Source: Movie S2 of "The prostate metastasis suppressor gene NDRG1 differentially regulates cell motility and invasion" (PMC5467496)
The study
The authors stably knock down NDRG1 (N-myc downregulated gene 1, known as a prostate metastasis suppressor) with lentiviral shRNA in several human cell lines, and test what this does to adhesion, spreading, migration, the actin cytoskeleton and invasion.

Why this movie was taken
It is part of the live-cell look at actin. HEK293 cells, a non-tumorigenic human line, stably carry Lifeact-RFP (red), which binds polymerised actin. Left panel: one parental cell (label HEK293). Right panel: one NDRG1-knockdown cell (label HEK293 NDRG1KD). Cells sit on glass-bottom dishes and were filmed on a confocal microscope with a 63x/1.4 objective. The yellow boxes probably mark the regions used for kymographs; the caption does not explain them. No clock or scale bar is visible in the frames seen, and no frame interval is stated for this movie. Many frames in the file are repeats.

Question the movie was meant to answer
How does polymerised actin behave over time, at the cell edges and elsewhere, in cells with and without NDRG1 knockdown?

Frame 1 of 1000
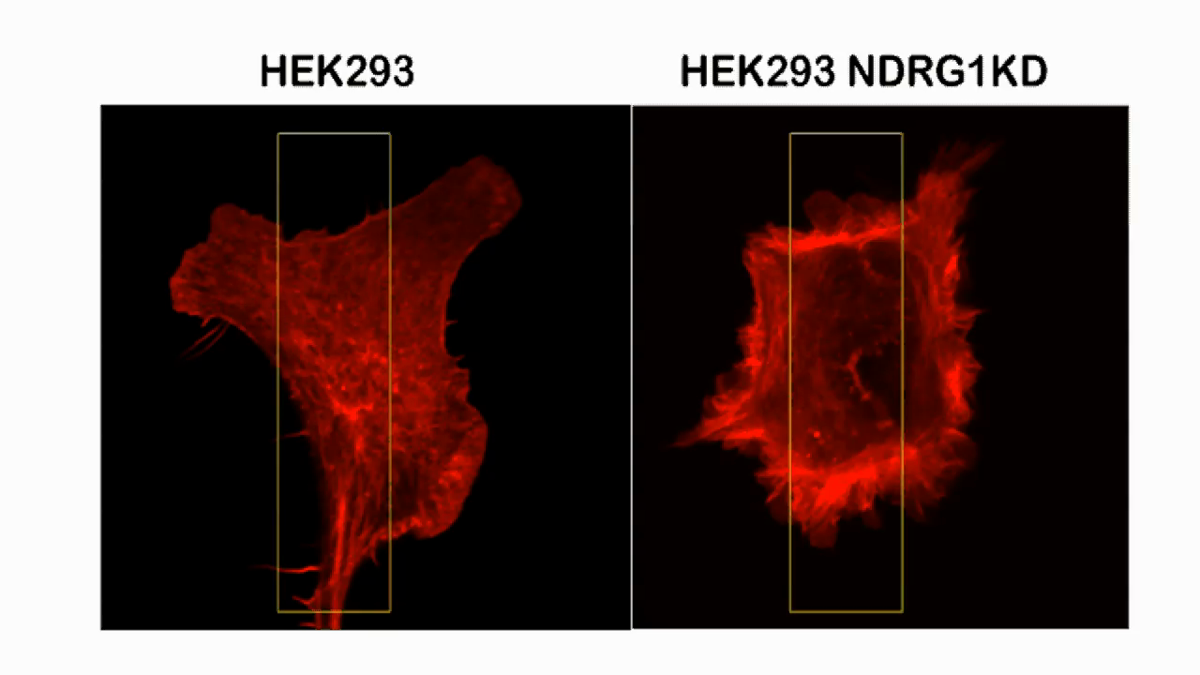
An adherent cell's shape reflects a balance within its actin network: filaments polymerise against the membrane to push out lamellipodia and filopodia, myosin II contracts bundled filaments, and adhesions anchor both to the substrate. Lifeact-RFP reports where polymerised actin accumulates, but not myosin activity or adhesions. The experiment asks whether loss of NDRG1, a metastasis suppressor, changes how this network is arranged and turns over, especially at the edge.

The parental cell is spread and polarised. It extends broad lobes with thin, modestly labelled margins, probably lamellipodia, separated by smooth concave edges that suggest tension between anchored regions. Parallel bundles run into a narrow process, which may be a trailing tail, though only movement can show that. A few fine spikes look like filopodia or retraction fibres, and actin puncta and short filaments fill the cell body.

The knockdown cell instead concentrates F-actin at its periphery. Thick bundles frame a dim centre, and outside them the margin bristles with dense spikes and small ruffle-like lobes, with no single dominant front. The bundles are probably contractile arcs or stress fibres. One cell per condition, with possibly different reporter levels or focal planes, makes distribution safer to compare than brightness, and dynamics cannot yet be judged.

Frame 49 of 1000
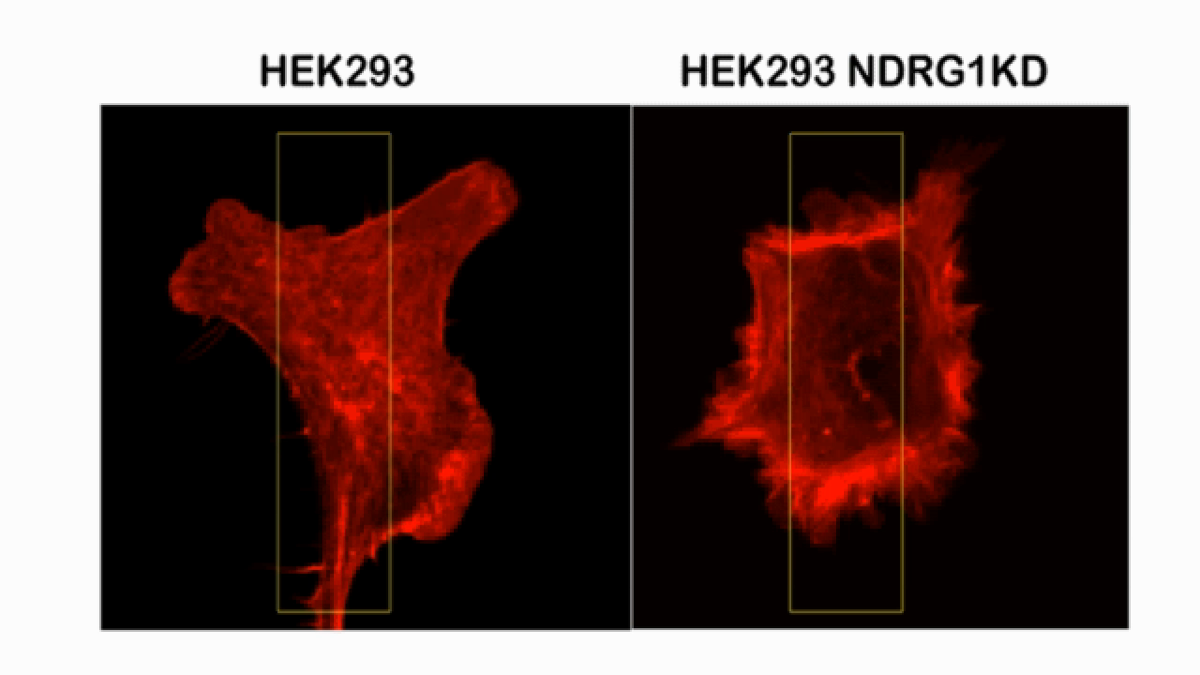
The parental cell is remodelling its edge locally while holding its overall shape. The picture stays the same and then changes in one step, so this is a single time point and no rate can be read from it. Lifeact-RFP rises by nearly a fifth over the whole cell, perhaps partly through focus, while the knockdown panel stays level. The rise is uneven. It almost doubles at the tip of the opposite arm, which narrows slightly, so F-actin is probably gathering there. The broad lobe beside the narrow process bulges slightly outward, and the band behind its margin gains only a little more than the cell as a whole. That gain would fit Arp2/3-type branched assembly or a ruffle folding into the focal plane, but it is weak evidence for either. The small left lobe rounds up. The concave edges and tail bundles hold, as expected if anchored, tensed actin turns over more slowly than the protrusive edge.

The knockdown cell barely changes: its peripheral bundles, spikes and curved central actin structure persist. One step cannot show whether its actin is more stable.

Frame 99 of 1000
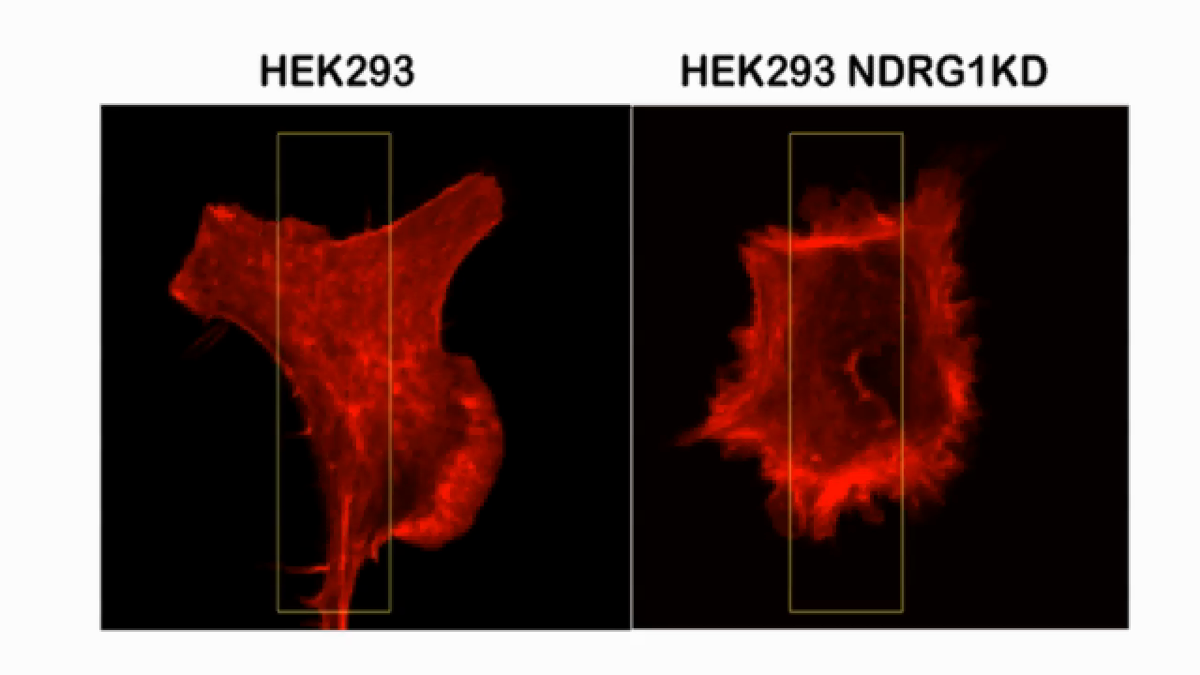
The parental cell is shifting protrusion toward one side. The broad lobe beside the narrow process advances over successive steps, and its Lifeact-RFP band widens and moves outward with it. This steady advance makes real lamellipodial growth more likely than the focal-plane effect raised earlier, although the thick, patchy band may include ruffles. Branched actin assembly is probably driving it.

Meanwhile the opposite arm shortens and narrows, and the left lobe loses its rounded bulges. Its edge pulls nearly straight between two corners where F-actin concentrates, as expected if adhesions hold the corners while contraction draws in the membrane between them. Competition for actin or Rac activity could link these regions, but neither is visible. The tail bundles hold.

The knockdown cell keeps its thick peripheral bundles and central curved structure while its small marginal lobes and spikes reshape and the fringe at one corner fades. Its edge is therefore dynamic but makes little net advance.

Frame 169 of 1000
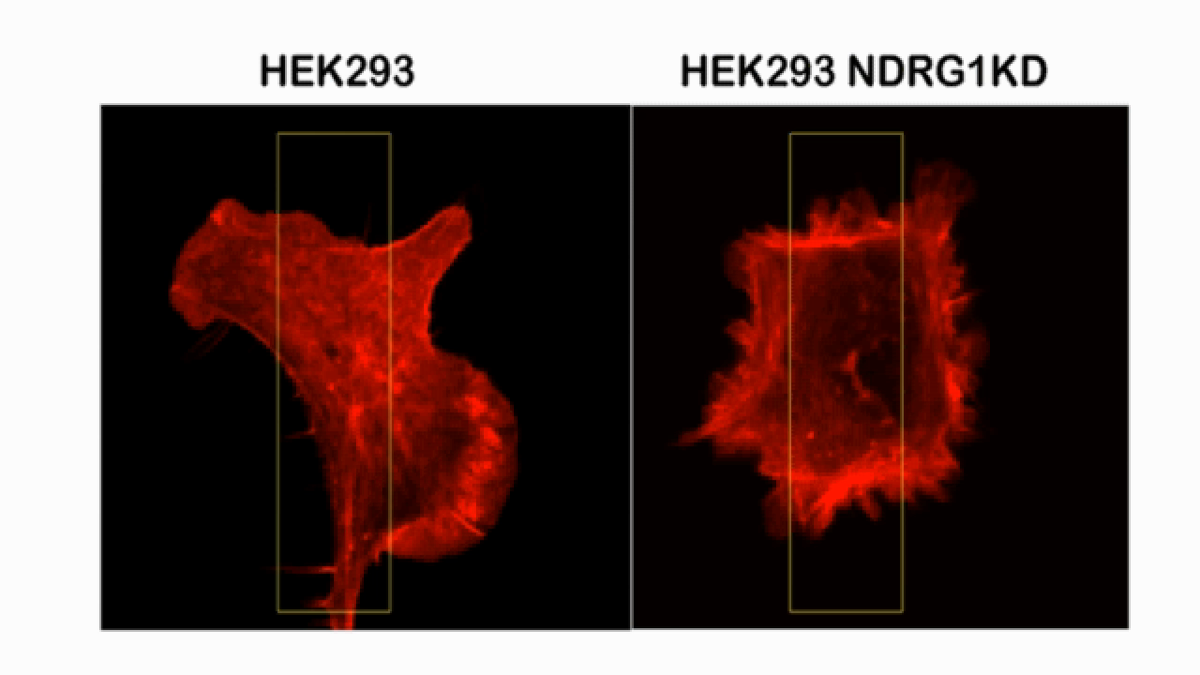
The parental cell keeps protruding on one side while retracting its arm, and it now re-extends an edge it had pulled in. The broad lobe advances further, and a thin, dimmer rim opens in front of its dense F-actin band, which breaks into clumps. This fits a lamellipodium moving ahead of a denser transition zone where filaments are reorganised, though ruffles could contribute. A straight radial bundle also sharpens within the lobe, probably a microspike of bundled filaments. The arm steadily shortens and narrows, consistent with adhesion release and contraction.

The left lobe's straight edge bows outward again and its lower corner rounds, so that earlier retraction was temporary. Because this happens while the large lobe still advances, it weakens the simple competition idea.

The knockdown cell reshapes its marginal lobes, extending a small fan at one upper corner, while its thick peripheral bundles and curved central structure persist. Its protrusive actin remodels outside a stable frame, again with little net advance.

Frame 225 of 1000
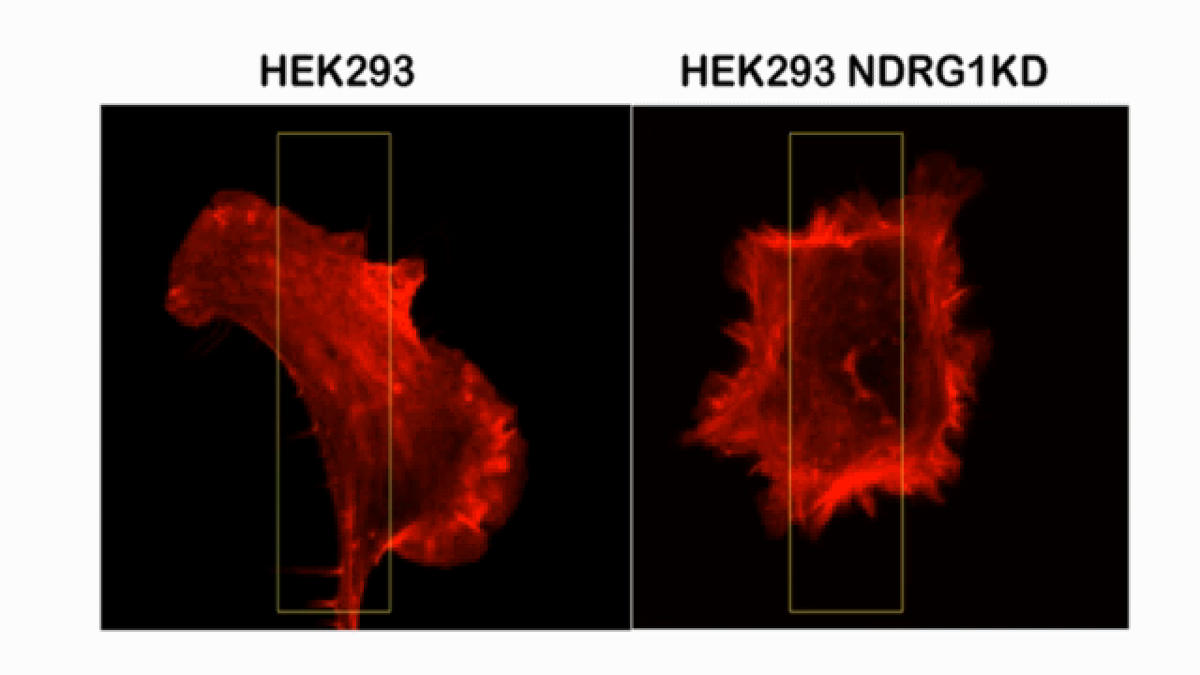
The parental cell collapses its retracting arm to a short stub in two large steps, each nearly three times the earlier shortening per step. Its adhesions are probably giving way while myosin pulls the membrane in. Lifeact-RFP rises at the stub's base, and the cell body's mottled actin becomes streaked along the cell's length. Contraction could gather and align existing filaments this way, but cell thickening would also raise the signal, and new assembly isn't excluded.

The broad lobe keeps advancing at about its earlier pace, so it neither stops nor speeds up when the arm lets go. Its dense band resolves into short radial bundles behind a thin, dimmer rim, perhaps microspikes or folds. The opposite lobe extends and rounds, so the cell is elongating between two protrusive ends. The tail bundles hold.

The knockdown cell lengthens its corner fan slightly and reshapes its spikes. Its peripheral bundles and central structure persist, so its edge remodels without comparable whole-cell reshaping.

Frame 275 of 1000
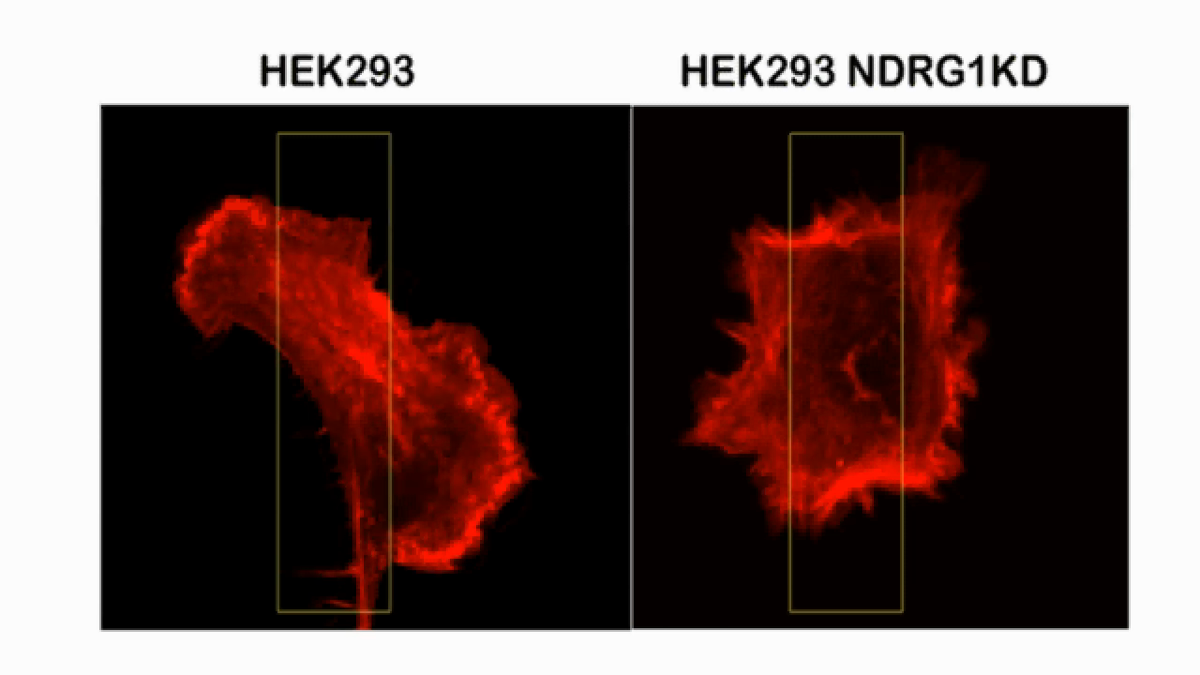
The parental cell absorbs its arm and then reorganises actin at both ends. First the stub is drawn into the cell body, leaving a dense F-actin patch that flattens into a shoulder, as expected if contraction finishes the retraction. Then, in one abrupt step, both lobes lose their dim outer rims and Lifeact-RFP concentrates in a narrow, ragged band at the edge itself. The broad lobe's lower margin pulls in beside a pointed tip, while its upper shoulder pushes outward. Its lamellipodium has probably stalled and folded into ruffles in places while protrusion moves along the margin. The simultaneous change suggests a cell-wide shift in Rac/Rho signalling, though a focal shift or longer time gap could contribute.

The opposite lobe also draws back slightly, so the two-ended elongation noted earlier did not continue. The tail thins and shifts toward the broad lobe, consistent with tension along it.

The knockdown cell is not simply holding its frame. The broad, spiky fringe along its lower edge condenses into a narrower, smooth concave bundle, as expected if contraction gathers filaments between anchored corners. A few spikes reshape, and the central structure persists.

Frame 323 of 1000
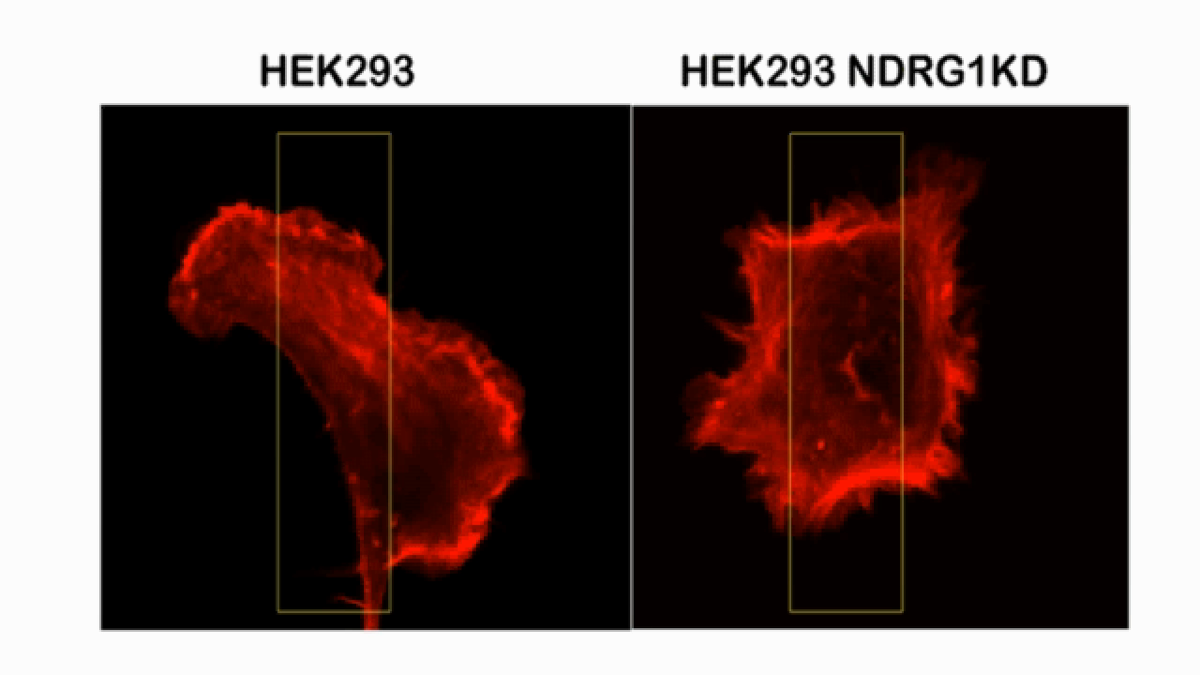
The parental cell resumes protrusion, so the stall suggested earlier was local and temporary. The angular flank of its left lobe rounds into a broad, scalloped front, with clumped F-actin behind a dimmer rim, and the lobe's lower corner swells outward. This fits renewed branched assembly, with some of the membrane folding into ruffles. A thin rim also reopens along the broad lobe's upper shoulder, while its pointed tip blunts and its lower margin stays narrow and dense. Protrusion is therefore being redistributed along the margin.

Lifeact-RFP falls through the cell body, and the dense patch left by the retracted arm fades while the edge stays prominent. Contracted filaments may be disassembling or spreading out, perhaps supplying actin to the edge, but focus or bleaching could add to the loss. The side fibres near the tail weaken, probably as they detach, and the concave edge stays taut.

The knockdown cell turns one pointed corner into a small rounded lobe, while its peripheral bundles and central structure persist.

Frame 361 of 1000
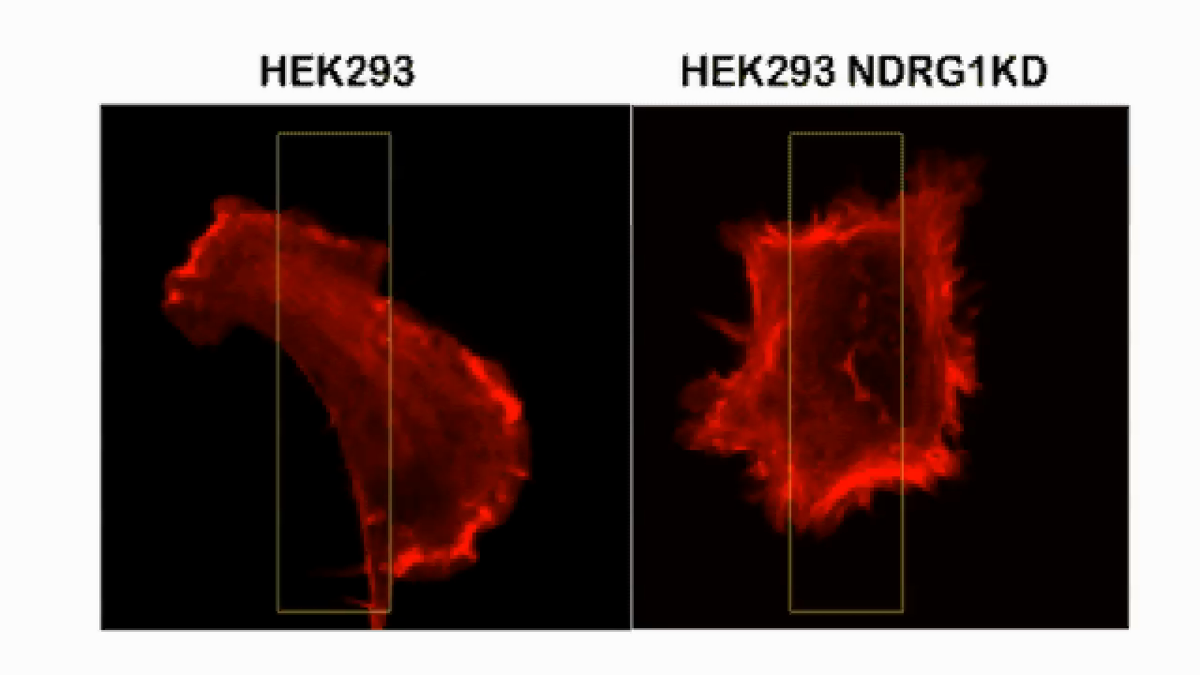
The parental cell moves protrusion along the broad lobe's margin again. In the first step, the dense lower flank beside the pointed tip begins to fill outward. In the later steps, the tip merges into a smooth, convex front with a thin, dim rim, as expected for a newly spreading lamellipodium. Meanwhile the upper shoulder loses the rim that had reopened there and flattens, leaving F-actin packed into a narrow band at the edge. Branched assembly has probably shifted to the flank while the shoulder retracts or folds.

The left lobe's rounded front does not last. It draws inward between two F-actin-rich corners, probably held by adhesions, while the lobe's opposite corner squares off as a dim sheet. The cell body's streaked actin fades further, which fits disassembly or relaxation of aligned filaments, but compression and focus may exaggerate the smoothing. The tail and taut concave edge hold.

The knockdown cell extends its lower side lobe slightly and reshapes its spikes, while its peripheral bundles and central structure persist.

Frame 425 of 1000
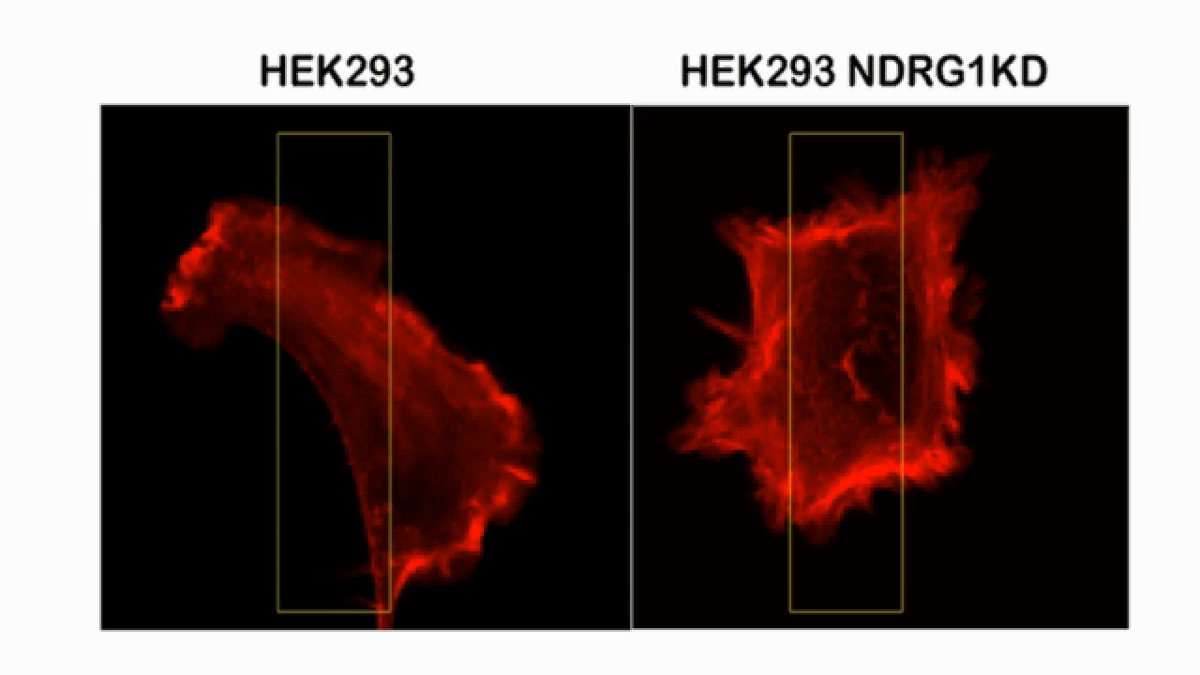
The parental cell keeps pushing out the flank of its broad lobe and builds a radial actin bundle into it. A short, faint spike in the new front brightens and then lengthens with the edge, spanning the dim rim. This fits a microspike made by converging and bundling lamellipodial filaments, although a radial fold would look similar. The shoulder above it draws back slightly and loses its continuous dense band, which breaks into a scalloped margin, so F-actin there is being dispersed or turned over. Next to the tail, the lobe's lower corner straightens into a dense oblique edge running into the tail, probably under tension, and the tail shifts slightly toward the lobe.

At the left lobe, the concave edge between the two corners fills with thick F-actin clumps and then stops, so assembly there gains little ground, probably because ruffles fail to adhere. The lobe's dim lower corner rounds off.

The knockdown cell's corner fan splits into separate spikes, one flank extends a long, thin spike and the opposite flank a small, dim fan. A few short F-actin rods stand in a row beyond one end of the central structure. The lower concave bundle and the central structure persist.

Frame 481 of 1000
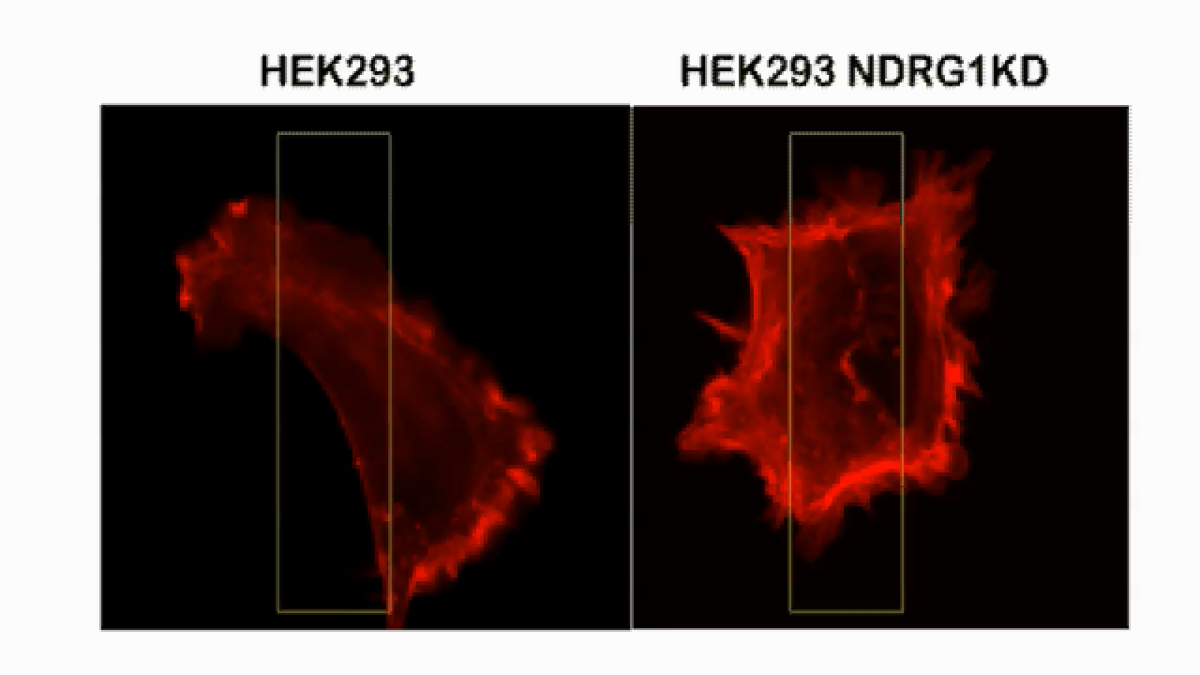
The parental cell now shifts toward its broad lobe, coupling protrusion there to retraction at the opposite end. The lobe's front pushes into a blunt point and its lower flank moves outward, while the F-actin band along that flank breaks into short radial clumps, probably microspikes or folds in a spreading lamellipodium. Arcs appear behind the front, perhaps lamellar filaments gathered by retrograde flow and myosin. The margin between the two lobes also changes: its thin F-actin line disappears, and a dim sheet fills the hollow and bows outward, so spreading here occurs without a dense edge band. The left lobe draws back and its clumped edge thins to a few foci, supporting the earlier idea that its ruffles failed to adhere. The tail shifts the same way, still drawn thin. Body signal falls further, though bleaching or focus could contribute.

The knockdown cell pushes its flank fan outward on a narrow base, a local advance, and extends small, dim lobes beyond its upper and lower bundles. Its upper left corner sharpens to a point beside a taut concave flank, probably under tension. More short rods appear beside the central structure, which persists.

